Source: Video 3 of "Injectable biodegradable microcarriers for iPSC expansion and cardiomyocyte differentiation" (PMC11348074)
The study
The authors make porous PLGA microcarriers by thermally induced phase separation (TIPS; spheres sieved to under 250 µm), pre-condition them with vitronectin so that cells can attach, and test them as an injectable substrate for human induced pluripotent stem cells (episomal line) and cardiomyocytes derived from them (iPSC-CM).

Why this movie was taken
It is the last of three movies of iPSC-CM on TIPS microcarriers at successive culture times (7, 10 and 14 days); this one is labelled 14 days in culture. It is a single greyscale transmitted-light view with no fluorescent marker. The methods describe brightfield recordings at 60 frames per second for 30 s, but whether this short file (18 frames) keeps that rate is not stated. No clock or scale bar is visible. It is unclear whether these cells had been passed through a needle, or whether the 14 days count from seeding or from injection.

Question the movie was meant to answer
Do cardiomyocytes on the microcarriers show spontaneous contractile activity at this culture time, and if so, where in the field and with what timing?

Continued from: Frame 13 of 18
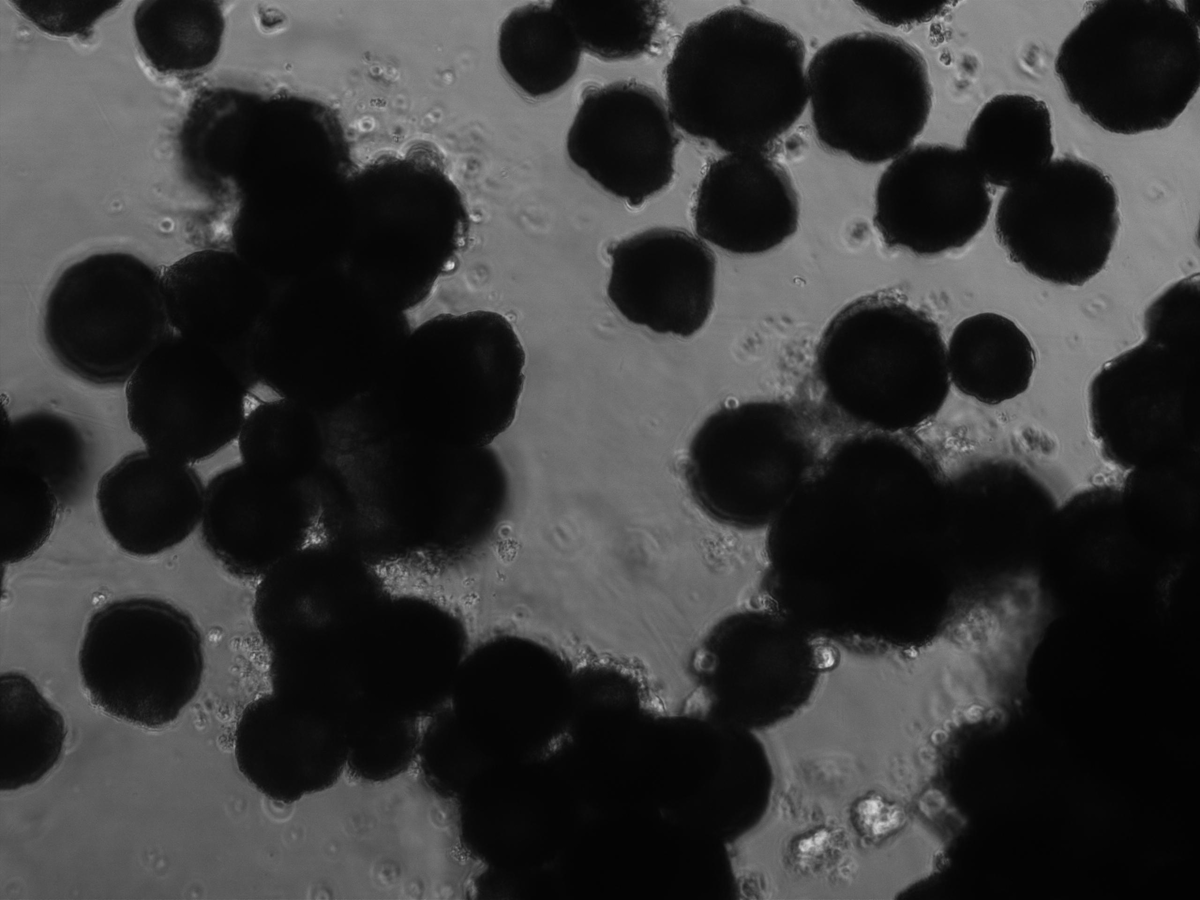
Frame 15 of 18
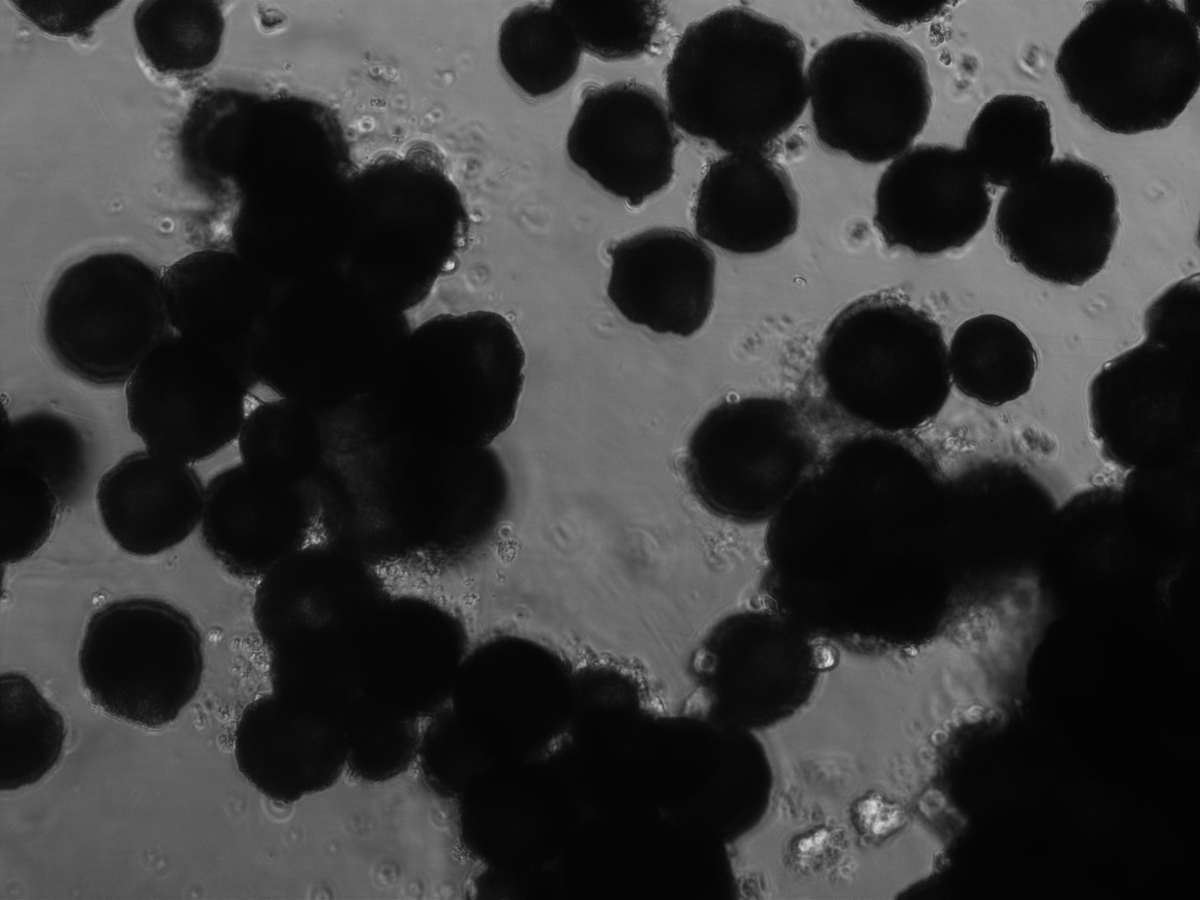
The cardiomyocytes pulling on the bridged pair relax, which makes a beat much likelier here than a one-way slip. The nearest sphere gives back about a third of its displacement in frame 14 and most of the remainder in frame 15, rising away from the large cluster and carrying its rim-bound body with it. Its partner eases away from the clearing too, and the small touching sphere, which still drifted slightly further in frame 14, follows in frame 15. As tension falls, stretched tissue and carrier contacts probably push these passive spheres back.

The granular bridge moves with the pair without clearly changing length, so the muscle is still best placed at or beneath the cluster contact. The first aggregate does not join in, which keeps the two groups mechanically out of phase.

Pull and recoil separated by about two frames would mean roughly 0.03 s at 60 frames per second. In single iPSC-CM, contraction and relaxation together took about 0.4 to 1 s (PMC3984432), so that spacing is implausible. The frames are probably more widely spaced, making the early quiet period longer than that rate suggested.

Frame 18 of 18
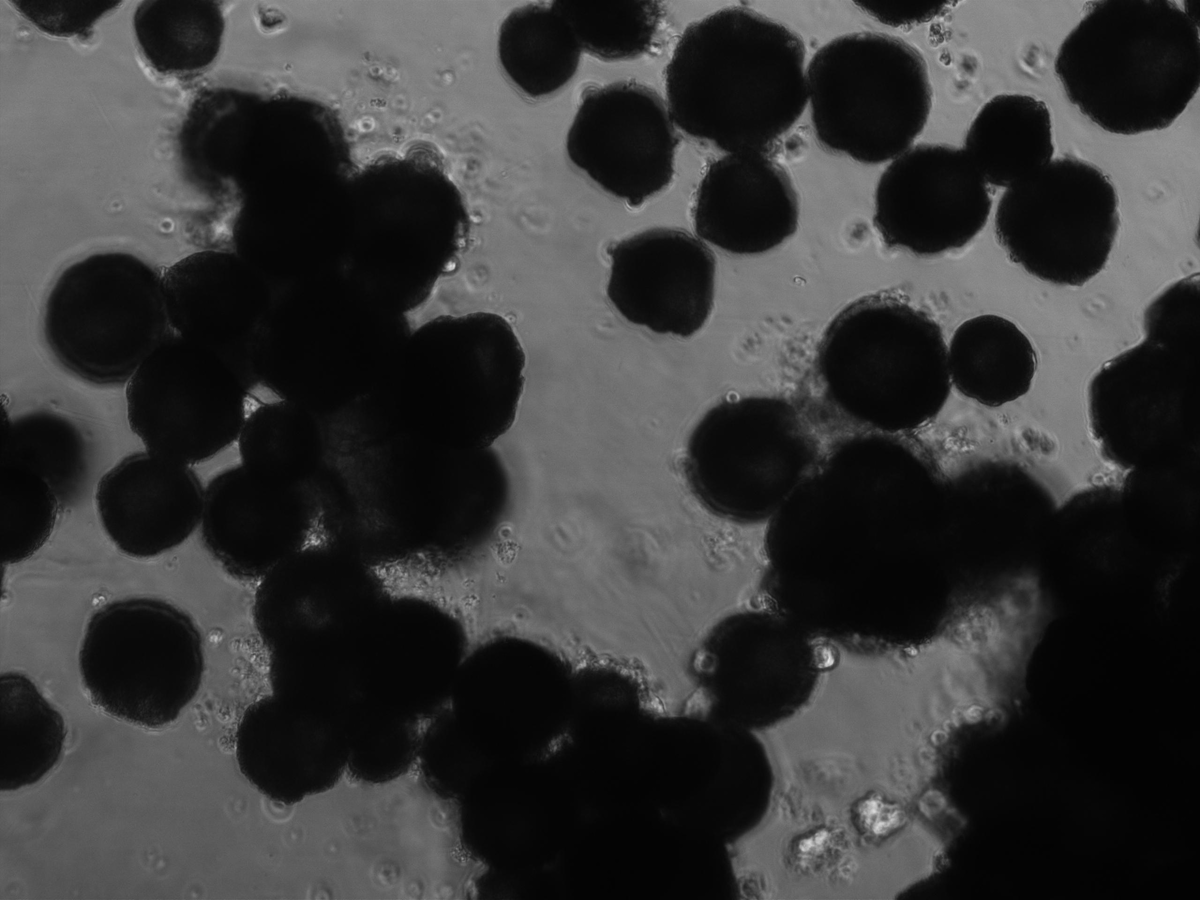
The large aggregate and the group at its lower end probably start a second beat as the movie ends. After two quiet frames their spheres jump in frame 18 in the directions they took in frames 7 and 8: the lower group steps away from the aggregate again, and the ragged-edged sphere, the granular tissue and the blurred sphere move toward it. The upper spheres have made only part of their earlier movement. The lone carrier and the floor cells beside the aggregate are nudged as before, and the outer end of the chain moves too, while the loose carriers across the clearing stay still.

The same pattern repeating makes slip or settling unlikely and points to muscle being excited again. The onsets lie about 11 frames apart at the lower group. At 60 frames per second that would be over 300 beats a minute, whereas single iPSC-CM beat about 12 to 66 times a minute in another study (PMC3984432), which again suggests widely spaced frames.

The bridged pair completes its recovery by frame 17, as expected for muscle back in diastole, and does not join this beat strongly. One interval between two onsets, the second without its recoil, cannot show how regular the rhythm is.

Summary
Cardiomyocytes attached to vitronectin-coated PLGA spheres probably pull on these passive carriers when they contract, and stretched tissue and contacts push them back during relaxation. The muscle itself is mostly hidden, so sphere displacement reports its force. Frame spacing is unknown, so times are given as frames.

The upper part of the large aggregate is probably finishing a relaxation in frames 1 to 3, and the field is quiet in frames 4 to 6. In frame 7 the group at the aggregate's lower end moves, and in frame 8 nearly the whole aggregate follows. It springs back during frames 9 and 10, while its blurred sphere is pulled inward at frame 9, held at frame 10 and released mostly by frame 12. The outer end of the chain and nearby floor cells twitch at frame 10. The bridged pair across the clearing, slightly lifted from frame 8, makes the largest movement at frame 13 and has mostly recovered by frame 15. In frame 18 the aggregate and its lower group move again in the same pattern as at frames 7 and 8.

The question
The movie answers yes, with limits. It supports contractile activity at 14 days in several places: the large aggregate with its lower group, the tissue beside the blurred sphere, the outer end of the chain, and the bridged pair. A small sphere at the far edge of the field twitches once as well.

The aggregate starts two contractions, about 11 frames apart at its lower group, and the opening relaxation probably belongs to an earlier one. The bridged pair shows one full pull and release, about five frames after the aggregate. Two onsets do not establish regularity, and no rate per minute can be given without the frame interval. If the beat rate lies in the 12 to 66 per minute reported for single iPSC-CM (PMC3984432), frames are roughly 0.1 to 0.5 s apart. No stimulus is described, so spontaneity is likely but is not tested here. Most isolated carriers show no resolvable motion.

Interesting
First, neighbouring groups contract at different times, and the aggregate's lower group leads its upper spheres in the first beat. They could have independent pacemaker tissue, or a slow hidden connection could delay conduction. I am fairly confident of the lags and unsure of their cause. Longer recordings with calcium or voltage imaging, repeated with a gap-junction blocker, could separate these explanations.

Second, the load spreads beyond the moving muscle. The lone sphere and floor cells beside the aggregate are nudged in both beats, and the granular bridge moves with its pair without clearly shortening, so cells or matrix on the floor and in the bridge may act as passive links. Confidence is moderate, because depth is hidden. Staining cleared samples for cardiac troponin T, fibroblast markers and collagen would show what they contain, and cutting them would test whether they carry the load.

Third, many carriers stay still, especially loose ones. Aggregation may gather enough muscle to move spheres, or solitary carriers may hold few, weak or non-muscle cells. Confidence is low, since floor attachment could also stop them. Calcium imaging with cell counts per carrier, comparing single and clustered spheres, would distinguish absent activity from invisible force.

